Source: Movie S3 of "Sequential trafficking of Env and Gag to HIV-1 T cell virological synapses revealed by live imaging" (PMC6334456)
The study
The authors built an HIV-1 clone whose envelope protein, Env, carries superfolder GFP in place of its V1V2 domain. They use it with fluorescent Gag, the viral structural protein, to follow both proteins in living T cells and at contacts between infected and uninfected T cells (virological synapses).

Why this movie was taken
It is part of the live imaging of both proteins in the same cells. Jurkat cells (a human CD4 T cell line) were co-transfected with HIV Gag-iCherry (Gag, red) and HIV Env-isfGFP-∆V1V2 (Env, green); the Gag-iCherry clone also supplies untagged wild-type Env. Spinning disk confocal, single panel with both colours merged; only the sharpest single focal plane is shown. One image every 8 s; the printed clock runs from 0 to 4 min 56 s. The movie pauses on one frame. Scale bar 10 µm. The caption does not say whether uninfected target cells are present.

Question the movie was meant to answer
Where are Gag and Env in a living transfected T cell, and how do their distributions compare over time?

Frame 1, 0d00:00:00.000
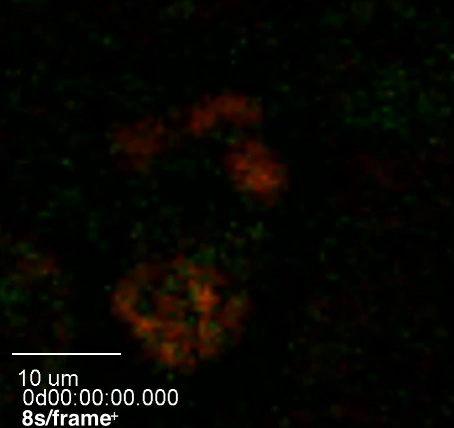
These Jurkat T cells are making the two proteins HIV-1 must bring together to bud infectious particles. Gag is made on free ribosomes in the cytosol and, in other work, binds PI(4,5)P2 in the inner leaflet of the plasma membrane and multimerises there into virus buds. Env takes the secretory route through ER and Golgi, reaches the surface as trimers and is quickly endocytosed, so much of it sits in internal compartments. The two must meet at the membrane, and at a virological synapse both can concentrate at the contact. The movie asks where each protein resides and whether they move together.

At the start, two cells express Gag-iCherry clearly but distribute it differently. The lower cell, about 12 µm across, holds Gag in a patchy mesh broken by dark gaps, probably organelles, with dim Env-isfGFP puncta scattered through it; some overlap Gag, others lie in the gaps, as expected if part of the Env is in vesicles. The upper cell has Gag in separate patches arcing around a dark interior, perhaps peripheral cytoplasm around the nucleus or membrane-associated Gag, with little Env above background. Env is weak enough that single specks are uncertain. No Gag-rich contact is evident between the two cells, and whether any neighbour is an uninfected target is unknown.

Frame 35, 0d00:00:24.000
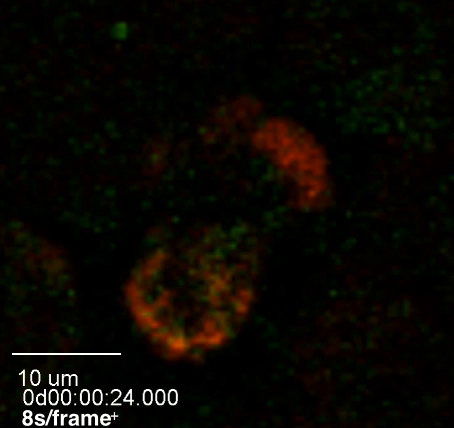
The upper cell pushes out a broad protrusion on the side away from its dark interior, and Gag fills it. Its outer edge holds still for 8 s, advances about 4 µm by 16 s as a dim shell separated from the old Gag patch by a gap, then becomes a bright, nearly uniform crescent by 24 s while Gag on the opposite side fades. An advance near 0.5 µm/s is fast for actin polymerisation alone and suits a bleb: membrane lifts off the cortex and pressure drives cytoplasm in. A single HIV-1 bud takes 8–9 min to assemble (PMC2766258), so this is probably mobile Gag. The cell's Gag in this plane rises about 1.7-fold from 16 to 24 s while the lower cell's stays level, so some Gag entered from above or below, by flow or as the cell rolled.

In the lower cell, Gag now traces more of the periphery around a darker interior. Its total Gag signal rises by nearly 40% from 0 to 16 s, so the plane probably now cuts through its middle; Gag need not have moved to the membrane. Faint Env persists on the side facing the upper cell, where Gag is sparse, perhaps in secretory or endosomal compartments. Gag and Env overlap only in part, with no Gag build-up between the cells.

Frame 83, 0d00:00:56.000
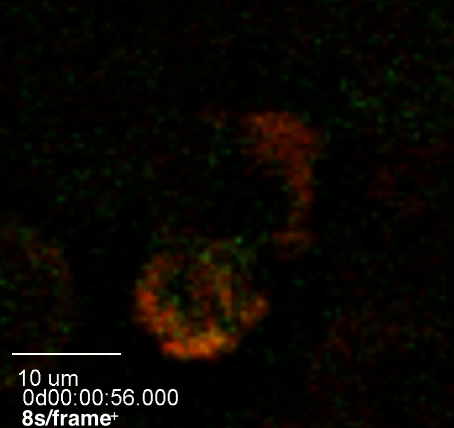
The upper cell seems to bleb again, which strengthens the bleb reading. Its Gag-filled crescent stays bright to 40 s while its outer edge pulls in by up to 1 µm, then narrows and dims by 48 s. A cortex re-forming under the bleb membrane and contracting by myosin II would do this, though in other cells bleb retraction takes 1–2 min (PMC4632591). The Gag visible in this plane also falls by almost 40% between 40 and 48 s while the lower cell's hardly changes, so part of the crescent probably left the plane as the cell rolled or its cytoplasm flowed. At 48 s a faint Gag shell stands off the crescent across a dark gap, and by 56 s a broad, even lobe of Gag lies there while the older part has thinned to a strand. Much of this Gag is therefore probably mobile and cytosolic. A small lobe also appears at the strand's end near the lower cell, without Gag enriching there.

The lower cell keeps its arrangement: Gag lines the periphery, brightest at the pole away from its neighbour, and skirts a round dark interior, probably the nucleus. Env stays in the Gag-poor zone facing the upper cell through successive images, so this pool is unlikely to be noise; it could be Golgi or recycling endosomes. Some Env overlaps Gag at the opposite pole. The interior's partial filling by 56 s may reflect a focus shift.

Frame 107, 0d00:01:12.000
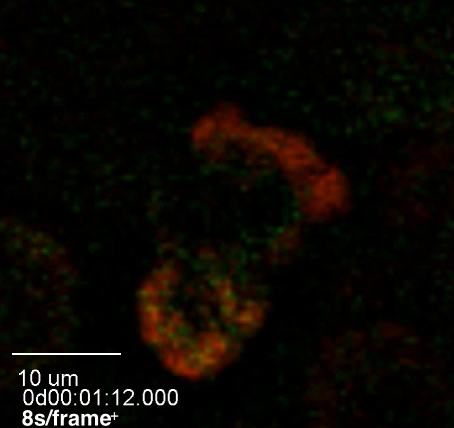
The upper cell keeps remodelling its edge, and Gag follows within seconds. By 64 s a second Gag-filled lobe appears on the far side of the earlier bulge. By 72 s both belong to one continuous arc, while the main bulge has shifted roughly 6 µm around the perimeter toward the formerly thin strand, leaving a narrower band behind. The small lobe near the lower cell swells slightly, then shrinks. This could be a travelling bleb, with cortex resealing behind it as membrane detaches ahead, or separate blebs arising and retracting in turn. The upper cell's Gag in this plane roughly doubles between 56 and 72 s while the lower cell's stays level, so neither version is a simple shift of Gag within the section; cytoplasm also came in from other levels, by flow or by the cell rolling. All of these fit mobile Gag better than a fixed assembly site.

The lower cell extends its Gag-rich pole about 2 µm away from its neighbour while its sides barely move. Env now appears as patches within that pole's Gag as well as in the Gag-poor zone opposite, so overlap remains partial. The bleb lobes carry almost no detectable Env, consistent with cytosol entering without Env-bearing organelles.

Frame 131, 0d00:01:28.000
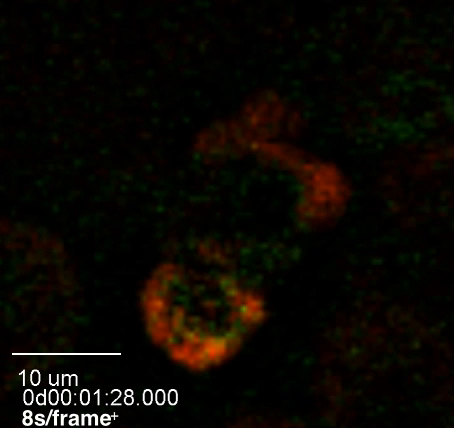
The upper cell starts another bleb-like protrusion, now from the middle of its Gag arc. At 80 s the arc pinches between its far lobe and the main bulge. By 88 s a dim Gag lobe stands about 3 µm beyond that site, an advance of 0.3–0.4 µm/s and a little slower than the first, while the far lobe fades and the arc beneath thins to a strand. The main bulge stays put and rounds up, which favours separate blebs over one travelling bleb. The new lobe's low Gag signal probably reflects dilution as cytosol enters, or a lobe only partly in focus. The small lobe near the lower cell has lost its Gag, leaving faint Env specks.

The lower cell's Gag forms a more continuous, brighter peripheral band around the probable nucleus, though sharper focus could explain this. Env lies mainly along the band's inner edge, with some overlap, as ER, Golgi or endosomal Env would. This suggests that part of the earlier overlap at the Gag-rich pole was internal Env beside Gag, not shared budding sites.

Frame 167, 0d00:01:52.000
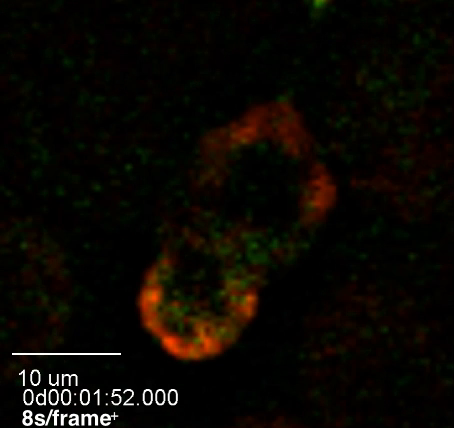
The upper cell is probably retracting one bleb and refilling its rim elsewhere. The Gag strand that joined the lobe and main bulge is gone by 96 s, but the dim lobe stays, brightens and broadens. By 104 s a thin Gag link runs along the outer edge, and by 112 s the main bulge has narrowed to a crescent. Gag now curves around a round dark interior, probably the nucleus, as expected if myosin II squeezes cytosol from the shrinking bulge into the rest of the rim.

In the lower cell, Gag thins into a sharper outer rim at the pole away from its neighbour, with Env mostly inside it. This could reflect more Gag at the membrane, or a different focal level. Between the cells, Env becomes more evident by 112 s and reaches toward the upper cell's crescent, with only weak Gag. I had assigned this pool to the lower cell, but it could belong to either cell. Env without matching Gag there does not resemble a mature virological synapse.

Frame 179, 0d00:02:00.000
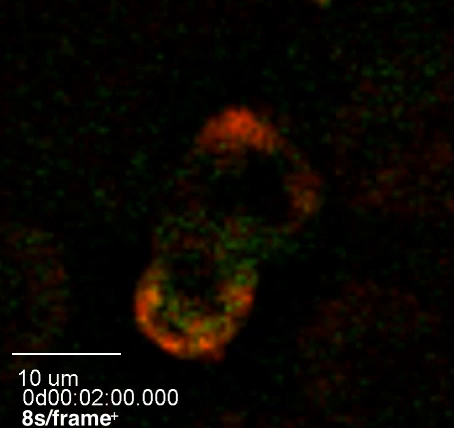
The upper cell is probably draining one side of its rim and refilling the other. Within 8 s the crescent pulls in by about 1 µm and dims, the neighbouring shoulder of the newer lobe collapses to a thin Gag strand, and the part of the lobe farther from the crescent brightens without its outer edge advancing. This fits cortical contraction pushing Gag-bearing cytosol around the nucleus better than new Gag assembly, though a focus shift could contribute. Weak Env accompanies Gag in the brightened lobe, at less than a third of the Env found at similar Gag levels in the lower cell, and in a faint patch of the dimmed crescent. Some Env-bearing organelles probably lie in this older, compact cytoplasm, so this is not evidence of a shared budding site.

From the crescent, a faint Gag rim now curves toward the lower cell, probably marking the upper cell's edge. Much of the Env between the cells lies beyond that rim, which tilts the assignment back toward the lower cell, without settling it. The Env there still lacks a matching Gag build-up.

The lower cell keeps Env mostly inside its Gag rim and shows a small Gag-filled nub at its outer pole, possibly a minor bleb.

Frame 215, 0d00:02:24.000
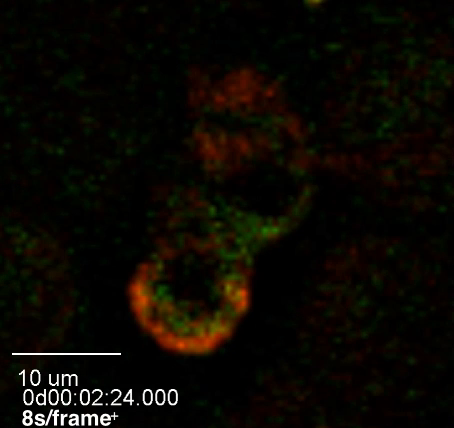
The upper cell drains its remaining side bulge, then blebs again at the opposite end. By 128 s the Gag crescent has thinned to a narrow rim and Gag is concentrated in one compact lobe with weak Env. At 136 s a very faint Gag cloud appears almost 4 µm beyond that lobe, and by 144 s it has brightened while the old lobe dims. The new lobe has no detectable Env, whereas part of the old one keeps a trace. Membrane advance followed by filling from the neighbouring pool again favours mobile, cytosolic Gag. The dark band between the lobes may be residual cortex or a fold out of focus.

Env gathers into a wedge between the cells, now several times its level at 72 s, that tapers continuously along the upper cell's rim around its dark interior. I now favour the upper cell as the owner of at least part of this pool, correcting my earlier tilt toward the lower cell. Env at the pole opposite the blebs could be Golgi or endosomes near a uropod-like rear. In other polarised T cells Gag and surface Env collect together at the uropod (PMC2965768); little Gag joins this Env, so neither that arrangement nor a virological synapse is supported.

The lower cell loses its small nub and keeps Env mostly inside a smooth Gag rim.

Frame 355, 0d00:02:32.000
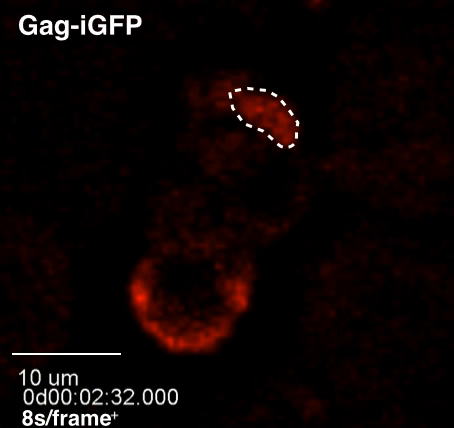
The upper cell shifts most of its visible Gag into one flank of its blebbing end within 8 s, forming a bright, fairly even crescent about 7 µm long and 3 µm wide. The older inner lobe loses most of its Gag, while the crescent fills a flank that held only a thin Gag rim, with little outward advance. Contraction squeezing Gag-bearing cytosol sideways, perhaps along a travelling bleb, explains such speed better than new assembly; a focus change could add to it.

The authors outline this crescent with Gag shown alone (labelled Gag-iGFP, although the construct is Gag-iCherry), so Env's disappearance is only a display change. At this same time point, Env still occupies the wedge between the cells and the adjoining rim, where Gag is faint, and is scarce in the crescent. The upper cell thus keeps Gag and Env largely at opposite poles, consistent with mobile Gag and organelle-held Env.

The lower cell keeps its Gag rim, weakest toward its neighbour, without visible change.

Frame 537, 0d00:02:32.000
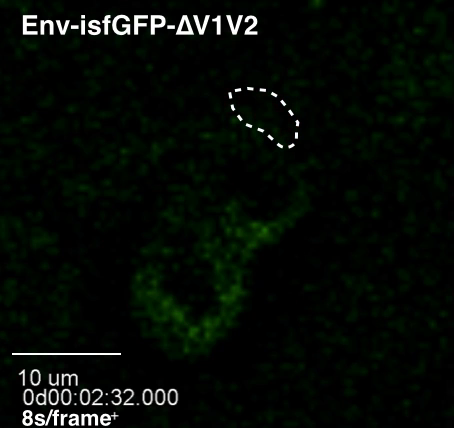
No biological time passes here: the movie pauses at 152 s and switches from Gag alone to Env-isfGFP alone, so the two proteins can be compared in the same cells at the same moment. The upper cell's outlined Gag-rich crescent holds almost no Env above background, although its Gag nearly matches the lower cell's rim, where Env is clear. That fits a bleb-like lobe filled by Gag-bearing cytosol while Env-bearing organelles stay behind. Untagged wild-type Env, or sparse surface trimers, would go unseen.

The lower cell holds Env in a broad U around its dark interior. Env peaks about 0.6 to 2.4 µm inside the Gag rim, closest on the flank near the wedge, and overlaps Gag there and at the outer pole. Both proteins avoid that interior, supporting a nucleus, and the perinuclear Env is probably largely in ER, Golgi or endosomes, as for another GFP-tagged Env in Jurkat cells (PMC8781834).

One arm of the U runs without a visible break into the wedge between the cells and along the upper cell's rim, so my preference for the upper cell as owner of that pool is now weaker; it could be an extension of the lower cell.

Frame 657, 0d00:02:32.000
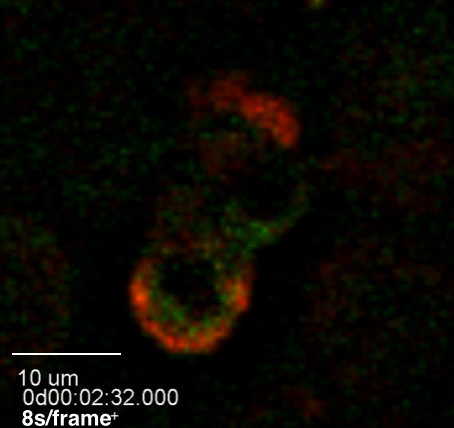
No biological time passes here: the clock stays at 152 s and the two proteins are simply shown together again, so the cells have not changed.

With both proteins in view, the lower cell has Gag as the outer layer, probably plasma membrane and thin cortical cytoplasm, and Env as an inner layer against the probable nucleus. The separation is not complete. Env alone reached nearly as far out as Gag at the outer pole, so strong Gag can mask weak Env in the merge, and some surface Env could lie within the Gag rim.

In the upper cell, the crescent remains Gag with no evident Env. Faint Gag specks accompany Env along the rim on the opposite side of its dark interior, as a thin layer of that cell's cytoplasm would. This tilts ownership of that rim back toward the upper cell, while the wedge stays unresolved. Gag between the cells is diffuse and weak, unlike a mature virological synapse.

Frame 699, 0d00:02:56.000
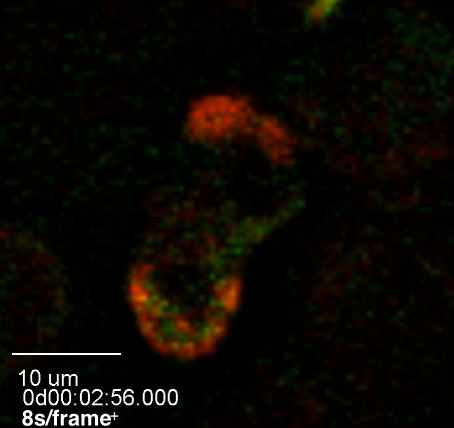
The upper cell returns its mobile Gag to the flank that emptied at 152 s. The crescent still dominates at 160 s, Gag spreads more evenly along the arc by 168 s, and by 176 s the opposite lobe is compact and bright while the old crescent is narrower and dimmer. That end has also pulled back about 2 µm, so contraction probably drives the cytosol sideways, although a focus shift could contribute. Such reversibility argues against the crescent being a stable Gag assembly site, since a single bud needs minutes to fill (PMC2766258). Most Env stays in the wedge and along the opposite rim, as organelle-held Env would, but a weak Env signal now lies within the compact lobe, so some Env accompanies Gag when cytoplasm draws back toward the cell body.

The lower cell narrows slightly and lengthens at its outer pole. A Gag patch now lies inside the Env there, so my outer-Gag, inner-Env layering was too simple; this may be internal Gag or an obliquely sectioned cell edge.

A body with both Gag and Env signal extends into view beyond the upper cell. It could be a cell edge or autofluorescent debris.

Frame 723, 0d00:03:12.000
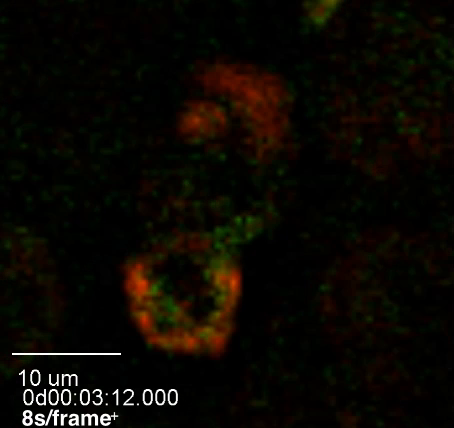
The upper cell blebs again, and Gag enters the new lobe within seconds. By 184 s, Gag has spread from the compact lobe into a dimmer, continuous arc with ragged outer bulges. By 192 s, a broad, even Gag lobe stands about 2.5 µm beyond the old edge, while the compact lobe has shrunk to a rounded remnant about 4 µm wide across a dark gap. Pressure-driven cytosol filling detached membrane explains this better than Gag assembly. Dilution probably contributes to the dimness, though so could focus.

The two compartments now differ in a telling way: at nearly equal Gag, the fresh lobe has no detectable Env while the remnant holds a weak Env signal. A bleb that admits cytosolic Gag and leaves Env-bearing organelles in the cell body would look like this. Env also stays in the wedge, and its tail along the upper cell's rim shortens by roughly 3 µm, perhaps as that rim contracts or leaves focus.

The lower cell's outer pole flattens, and the Gag patch inside the Env there is gone. A faint Gag band now closes its ring on the side facing its neighbour. Much of the Env wedge lies outside that band, favouring the upper cell as owner. The band is too weak to suggest a synapse.

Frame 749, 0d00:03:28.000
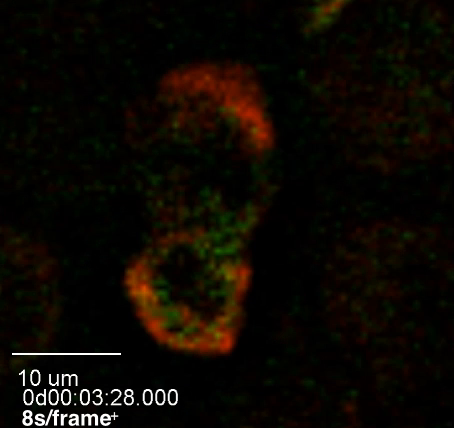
The upper cell consolidates its new bleb into a cap over its blebbing end, and Gag drains into it from the older compartment. By 200 s the compact remnant has faded to a weak patch that still holds some Env, and the lobe spreads over it without Env; by 208 s only a thin Gag mesh remains there. The cap's opposite flank pulls in about 2 µm while its Gag brightens and narrows, as expected if a cortex re-forms and contracts under the bleb membrane, concentrating mobile cytosolic Gag. A focus shift could contribute. A trace of Env appears in that contracting flank by 208 s, so the cap's exclusion of Env does not last.

Most Env stays behind again, and spreads with sparse Gag across the end facing the lower cell. A faint rim runs from the cap around the dark interior to this Env, strengthening the upper cell's claim to much of it, probably as organelle-rich cytoplasm around the nucleus.

The lower cell keeps its faint Gag band toward its neighbour. Env crowds outside one end of that band without matching Gag enrichment, so a synapse remains unsupported.

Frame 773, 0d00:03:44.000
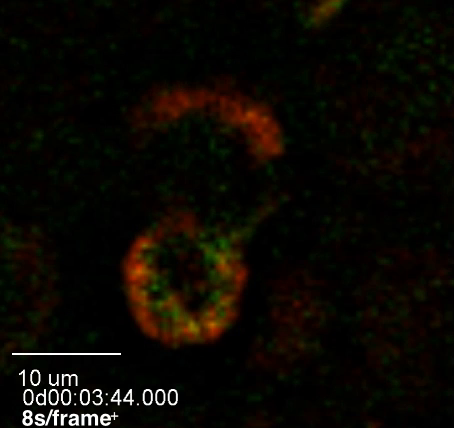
The upper cell probably retracts its bleb into a thin layer of cytoplasm over the nucleus. At 216 s the older inner compartment has lost its remaining Gag while one flank of the cap brightens. By 224 s the cap's crest has pulled back about 2 µm and Gag forms a continuous arc, roughly 3 µm thick, around a large dark interior. This fits a re-formed, contracting cortex spreading mobile Gag sideways.

The Env wedge persists at 216 s, then loses about half its signal by 224 s, leaving a thin Gag- and Env-bearing strand along the upper cell's rim, while Env at the lower cell's shoulder, inside its Gag outline, stays strong. My assignment of much of the wedge to the upper cell was therefore too firm; both cells probably contribute. Such abrupt loss could mean that the upper cell's share left the focal plane.

The lower cell rounds up, with Env along the inner side of a nearly complete Gag ring and some overlap at its outer pole. A dim Gag lobe faces the upper cell without matching Env, perhaps a small bleb rather than a synapse. A faint Gag-bearing body, probably part of another cell, comes into view along the lower cell's side, with no Gag or Env gathering between them.

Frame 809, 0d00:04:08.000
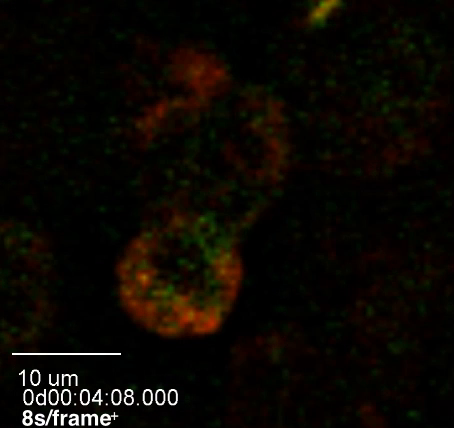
The upper cell blebs again, this time from the crest of its Gag arc. The arc is still continuous at 232 s. By 240 s a narrow Gag lobe has risen about 3.5 µm from the crest, an advance of roughly 0.45 µm/s; by 248 s it advances no further but is about 5 µm wide. As it fills, Gag disappears from the arc beside it, one flank thins to a strand joined to the lobe, and the other becomes a dim shell around a dark space. Cytosolic Gag draining from both flanks into a pressurised bleb would do this, although the cell's Gag in this plane also falls by more than a quarter from 240 to 248 s, so some of it left the section. Env again does not follow.

Env outside the lower cell's ring recovers only partly at 232 s, then settles at about half its 216 s level, so the loss at 224 s was more than a one-image flicker. Env stays strong at the lower cell's end facing its neighbour, inside or beside its Gag ring and without matching Gag, so a synapse remains unsupported.

The lower cell now shows Gag in a thicker layer at its outer pole, intermixed with some Env, probably a different optical level through its cytoplasm.

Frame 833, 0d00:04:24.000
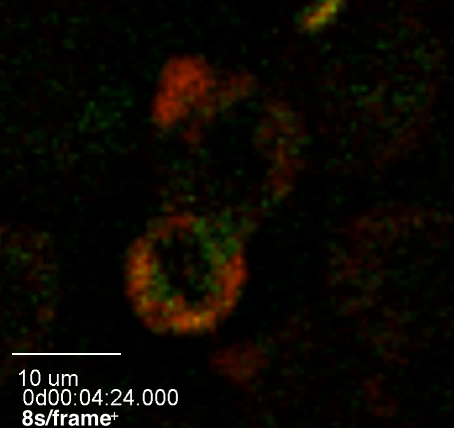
The upper cell probably re-forms cortex under its bleb and squeezes the Gag-bearing cytosol into one flank. At 256 s Gag is spread broadly and dimly, partly filling the dark space between the lobe and the strand beside it. By 264 s that flank holds a bright, nearly even Gag mass about 5 by 6.5 µm, while the strand's outer end has pulled in by over 1 µm and the rest of the crest is dimmer. Spreading first, then concentrating within 8 s, suits mobile Gag better than new assembly. The cell's Gag in this plane rises by more than a third as the mass forms, while the lower cell's does not, so part of it came from other levels. The mass again contains little Env.

The lower cell's Gag layer thins into a sharp ring around a clear dark interior, supporting the earlier idea that its thickening was optical. Env lines the ring's inner edge, overlaps Gag at the outer pole, and fills the gap in the ring facing the upper cell. Gag closes only the other part of that side, so the proteins adjoin there without the joint build-up expected of a synapse.

The faint Gag-bearing body that had been beside the lower cell now lies just beyond its outer pole as a compact patch with no evident Env. The lower cell's Gag ring shows no response to it.

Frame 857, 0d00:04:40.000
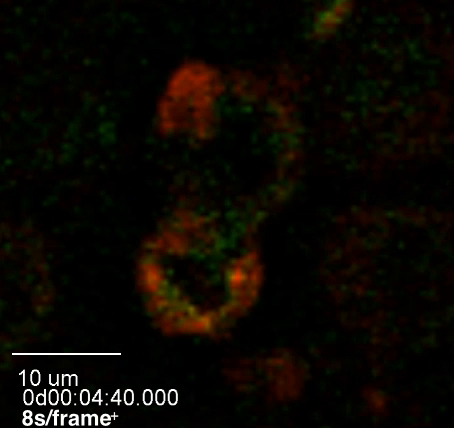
The upper cell now holds its Gag-bearing cytosol in one flank instead of passing it on. The mass stays bright and about 5.5 by 7 µm through 272 and 280 s, with its outer contour rounding into a dome and the opposite rim thinning to a dim strand with scattered Env. A bleb whose cortex has re-formed could pause like this. Sixteen seconds of stability does not make it an assembly site, and it still contains almost no Env.

The lower cell still holds the Env that has sat at its shoulder since about 224 s. At 272 s it appears as a compact patch about 3 µm wide, beside the dark interior and within the gap in its Gag ring, which strengthens this cell's claim to that part of the pool, probably Golgi or endosomes. By 280 s Gag fills a broad, mottled zone toward the neighbour and the dark interior looks shorter. Cytoplasm may have moved there, but a plane skimming past the nucleus is equally likely. Env lies mainly beside this Gag with some mixing, so joint synaptic build-up remains unproven. Brighter Gag spots mark both flanks, much as they have in many images since about 100 s; they could be membrane or internal clusters, or where the rim is cut edge-on.

The faint body beyond the outer pole appears as two spots at 272 s, then as one broader patch.

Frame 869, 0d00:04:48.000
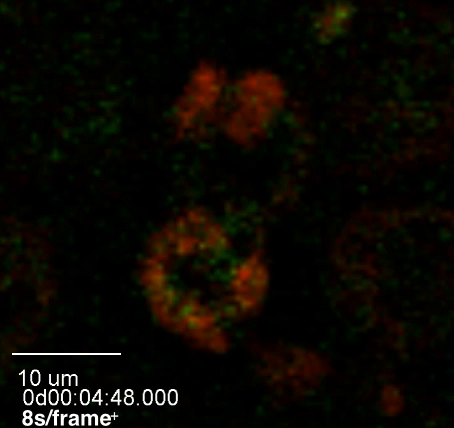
The upper cell's pause ends: Gag leaves the flank it had filled for at least 16 s and appears in a second lobe beside it. Within 8 s the old mass narrows to a tapering band as its outer edge pulls in about 1.5 µm, while a fairly even lobe about 5.5 by 7 µm fills the neighbouring flank, where there had been only a dim strand and dark space. Cortical contraction driving cytosolic Gag into a softer region would do this. Because the old mass keeps much of its brightness, some Gag probably also entered from above or below the plane. The filled space cannot all have been a fixed nucleus, so I over-assigned that dark interior. Env contributes only specks, mostly at the new lobe's inner edge.

The lower cell closes most of its Gag ring toward its neighbour and extends a Gag-bearing tip about 1.5 µm at its outer pole. Env remains in the ring's remaining gap and inside it, without joint build-up with Gag suggesting a synapse.

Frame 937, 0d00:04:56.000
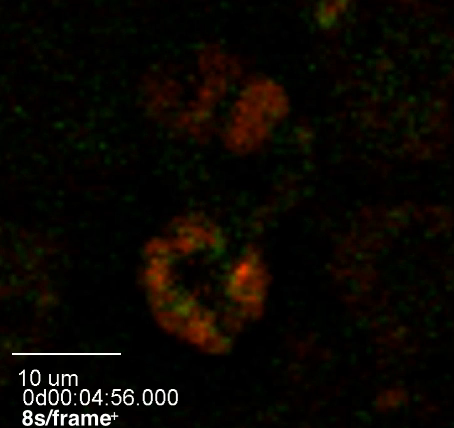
The upper cell probably ends the movie in another bleb, this time from the flank it had just been draining. Within 8 s that flank's tapering Gag band breaks into a weak strand, while dim, uneven Gag appears up to about 3 µm beyond its old edge, across a dark gap. Dilution of cytosolic Gag into newly lifted membrane fits, though defocus could add to the dimming. The neighbouring lobe keeps its Gag but narrows to about 4.5 µm. Env again barely enters, apart from a speck on the strand.

The lower cell reopens its Gag ring toward its neighbour around a clearer dark interior. A bright Gag spot persists on one flank with Env beside it, a candidate cluster at the membrane or inside the cell. Env between the cells fades to a thin, Gag-poor rim, perhaps through focus.

Over nearly five minutes, Gag and Env overlap only partly: Gag shifts within seconds, Env stays mostly internal, and no joint build-up indicates a synapse.

